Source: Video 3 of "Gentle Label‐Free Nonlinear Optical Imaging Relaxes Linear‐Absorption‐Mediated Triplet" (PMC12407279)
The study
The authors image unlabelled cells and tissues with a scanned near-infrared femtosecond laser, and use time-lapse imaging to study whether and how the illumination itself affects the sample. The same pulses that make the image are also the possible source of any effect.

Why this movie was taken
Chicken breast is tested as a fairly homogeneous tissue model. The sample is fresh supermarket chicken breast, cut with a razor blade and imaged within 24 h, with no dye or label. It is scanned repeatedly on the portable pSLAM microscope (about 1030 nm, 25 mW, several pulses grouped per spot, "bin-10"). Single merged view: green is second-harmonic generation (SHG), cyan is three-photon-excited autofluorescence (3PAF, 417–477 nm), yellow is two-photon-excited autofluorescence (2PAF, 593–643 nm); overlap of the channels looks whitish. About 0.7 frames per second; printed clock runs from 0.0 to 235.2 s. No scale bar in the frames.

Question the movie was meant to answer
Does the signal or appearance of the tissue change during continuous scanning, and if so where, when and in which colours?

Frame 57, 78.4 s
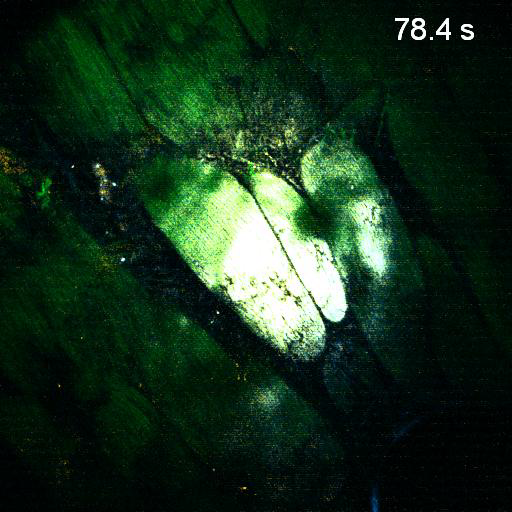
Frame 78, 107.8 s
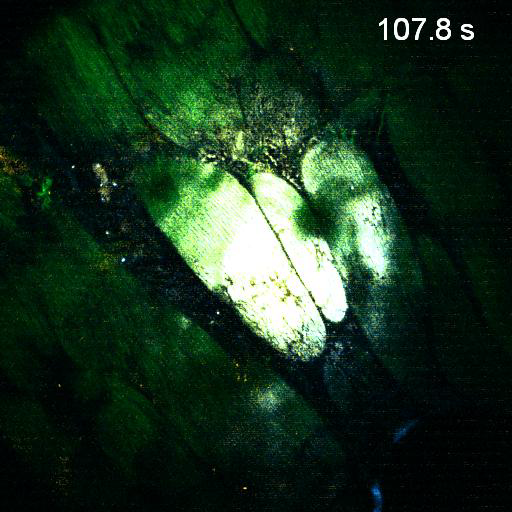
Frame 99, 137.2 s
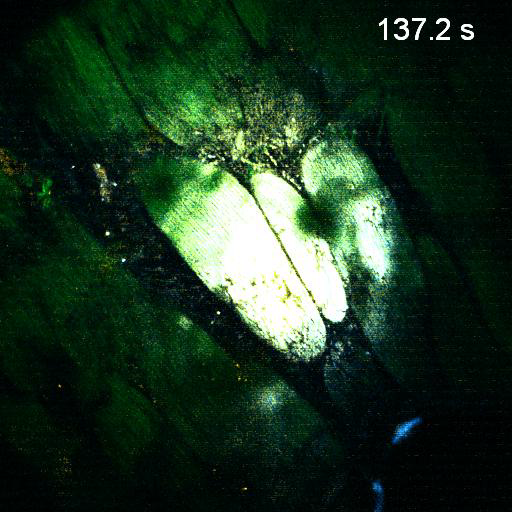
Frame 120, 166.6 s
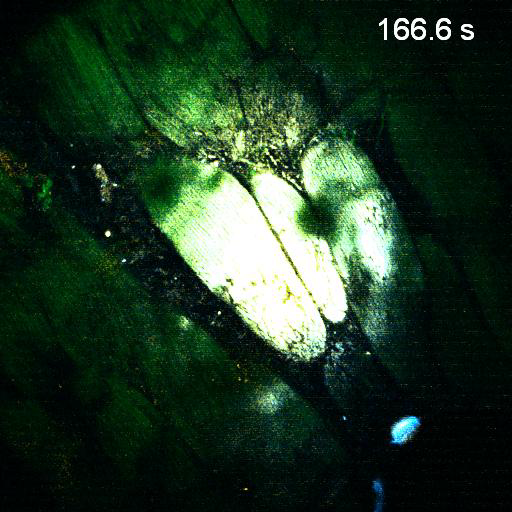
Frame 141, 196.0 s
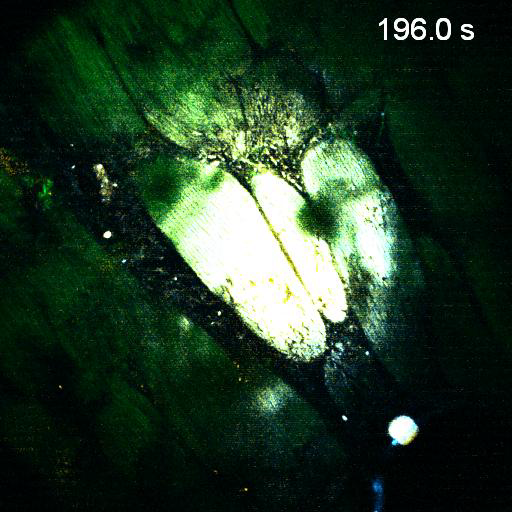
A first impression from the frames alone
An elongated 3PAF-rich body swells into a disc and becomes bright in every channel. Seen: a faint, 3PAF-dominated strand brightens from about frame 68. It is an oval by frame 116 and a near-circular disc by frame 135, then hardly grows while fibre outlines stay put. It starts with little SHG or 2PAF and ends bright in all three bands. This is the largest shape change in the movie, and it occurs where the surrounding tissue is dim and well off the field centre. Inference: an elongated cell or cell fragment lost volume control and became spherical, or a gas bubble inflated inside a thin tube. A residual red cell in a capillary is one candidate. Avian red cells are oval and nucleated, and haem is a strong absorber whose photoproducts can fluoresce. The early stop in growth fits a membrane or wall limiting expansion. With no scale bar, size cannot decide.

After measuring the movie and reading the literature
Laser-scanned rim body brightens, swells and rounds up
In one movie of repeatedly laser-scanned raw chicken breast, one thin blue-fluorescing body on the edge of a round dark space brightened, widened about threefold and pulled in one tip to become a bright disc about 17 micrometres across, at a spot the authors mark as laser damage without, in the text read, describing its change of shape.

What cannot be tested comes first. There is one body in one chicken movie, with no unscanned control, z-stack, third-harmonic channel or stain. Its shape change is seen; its cause and identity are inferred.

A faint blue (3PAF) strand lies near the lower right from the first frame. Averaged early frames place it on the rim of a round dark compartment about 107 um across, perhaps a vessel lumen or fat cell, with a second strand further along.

It brightens from frame 63, roughly exponentially, e-folding in 14-16 s. It widens from 29 x 9 px (frame 92) to 38 x 20 (116) to 33 x 28.5 (141), about 17 um (scale). The upper-right tip retracts: blue at 17 px along the axis falls from 243 to 5 between frames 115 and 130 while the body brightens. Saturation cannot do that, and tissue moves no more than 0.1 px sideways.

Several results go against the first reading or mine. No SHG gain is detectable: leftover green is -0.17 to +0.03 in the body against about +0.75 in fibres, though the unmixing is imperfect and the core clips late. The apparent delay of 2PAF behind 3PAF is not secure, because cyan display colour itself carries about 10% red. The second rim strand brightens earlier but never rounds. Area still creeps up after frame 141, partly through a rim tail.

Most likely, at about 58%, a cell or walled pocket was damaged by the laser and ballooned. A gas bubble (about 25%) is a serious rival, since the apparent volume gain is about tenfold, too much for simple cell swelling; but the cavitations the authors star here are dark and later, and this disc is filled. A single red cell is too small. Axial motion is unlikely but not excluded.

The authors saw the object: Figure 2c has an arrowhead on it, labelled heterogeneous white hyper-fluorescence, and Table S5 says such sites start at random points and spread nonlinearly and late. The text and captions read do not describe the precursor, rim position, rounding or retraction; supplementary figure images were not viewed.

Spreading bright spots recur in 2 of 4 other movies, rod-to-disc rounding in 0 of 4; one kidney blob became slightly less elongated, and some traces failed. Damage fluorescence, later bubbles and blebbing are already reported. This is a single undescribed shape sequence within a known kind of damage.

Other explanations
Gas or vapour bubble inflating in a thin cell or channel (about 25%): FOR - a confined rod becoming a sphere, apparent tenfold volume gain, authors report cavitation in this movie, Fig. 3g shows a 3PAF-visible bubble, protein-coated bubbles persist. AGAINST - cavitations starred in this movie are dark and appear only around f143-150; this disc is filled and grows over about a minute. Deciding test (THG or reflectance) cannot be run on this file.
Body moving into focus or rising axially (about 5%): lateral registration cannot exclude local axial motion; AGAINST - continuous morphing with brightening from a strand already in view.
Leak or coalescence of a fluorescent fluid or lipid drop (about 5%): not tested.
Single residual avian red cell (about 4%): FOR - haem absorbs; red cells photo-enhance (Table S4). AGAINST - rod about 19x5 um and disc about 17 um exceed one chicken red cell (about 12x7 um, textbook); Video 4 mouse cells did not do it, though they are another species at lower power. A stack of several cells is not excluded.
Saturation or bleed-through of an unchanged shape (<1%): excluded by tip retraction, though clipping explains the uniform white look.
Other: about 2%.

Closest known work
Nearest: PMC12407279 (source, opened by passages and figures): marks this same disc as heterogeneous WHF and says such sites spread. Left as new: one site's shape sequence (strand, widening, tip retraction, disc) and its rim position.
PMC10939229 (opened; same group): repeated scanning gives new 3PAF signal, then bubbles, spreading outward; no rod-to-disc body in the passage read, figures not viewed.
PMC4208781 (opened; Galli 2014): cumulative damage raises endogenous fluorescence; late long-lived bubbles; cites laser-induced cell blebbing. Same kind of damage, different shapes in passages read.
PMC9643501 (opened): protein-stabilised gas bubbles 1-10 um after femtosecond breakdown; much higher pulse energy (200-300 nJ).
PMC5974075: search result only, not opened.

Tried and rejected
A check failed (import). A check used a box that cut off most of the disc and followed the lower strand; discarded and redone in a check. Lateral drift rejected. Blooming rejected by tip retraction. SHG gain not found, with fibre positive control, but unmixing is imperfect and core clips. '3PAF first, 2PAF 27 s later', stated in my first draft, withdrawn: early red is compatible with the cyan display colour and a lower gain. 'Hardly any damage beside it', also in the draft, withdrawn: a small bright spot appears nearby at (345,413) from about f116-120. 'Unique in the field' narrowed to 1 of 4 measured sites; (105,270) could not be segmented. Eight literature searches gave no closer match.

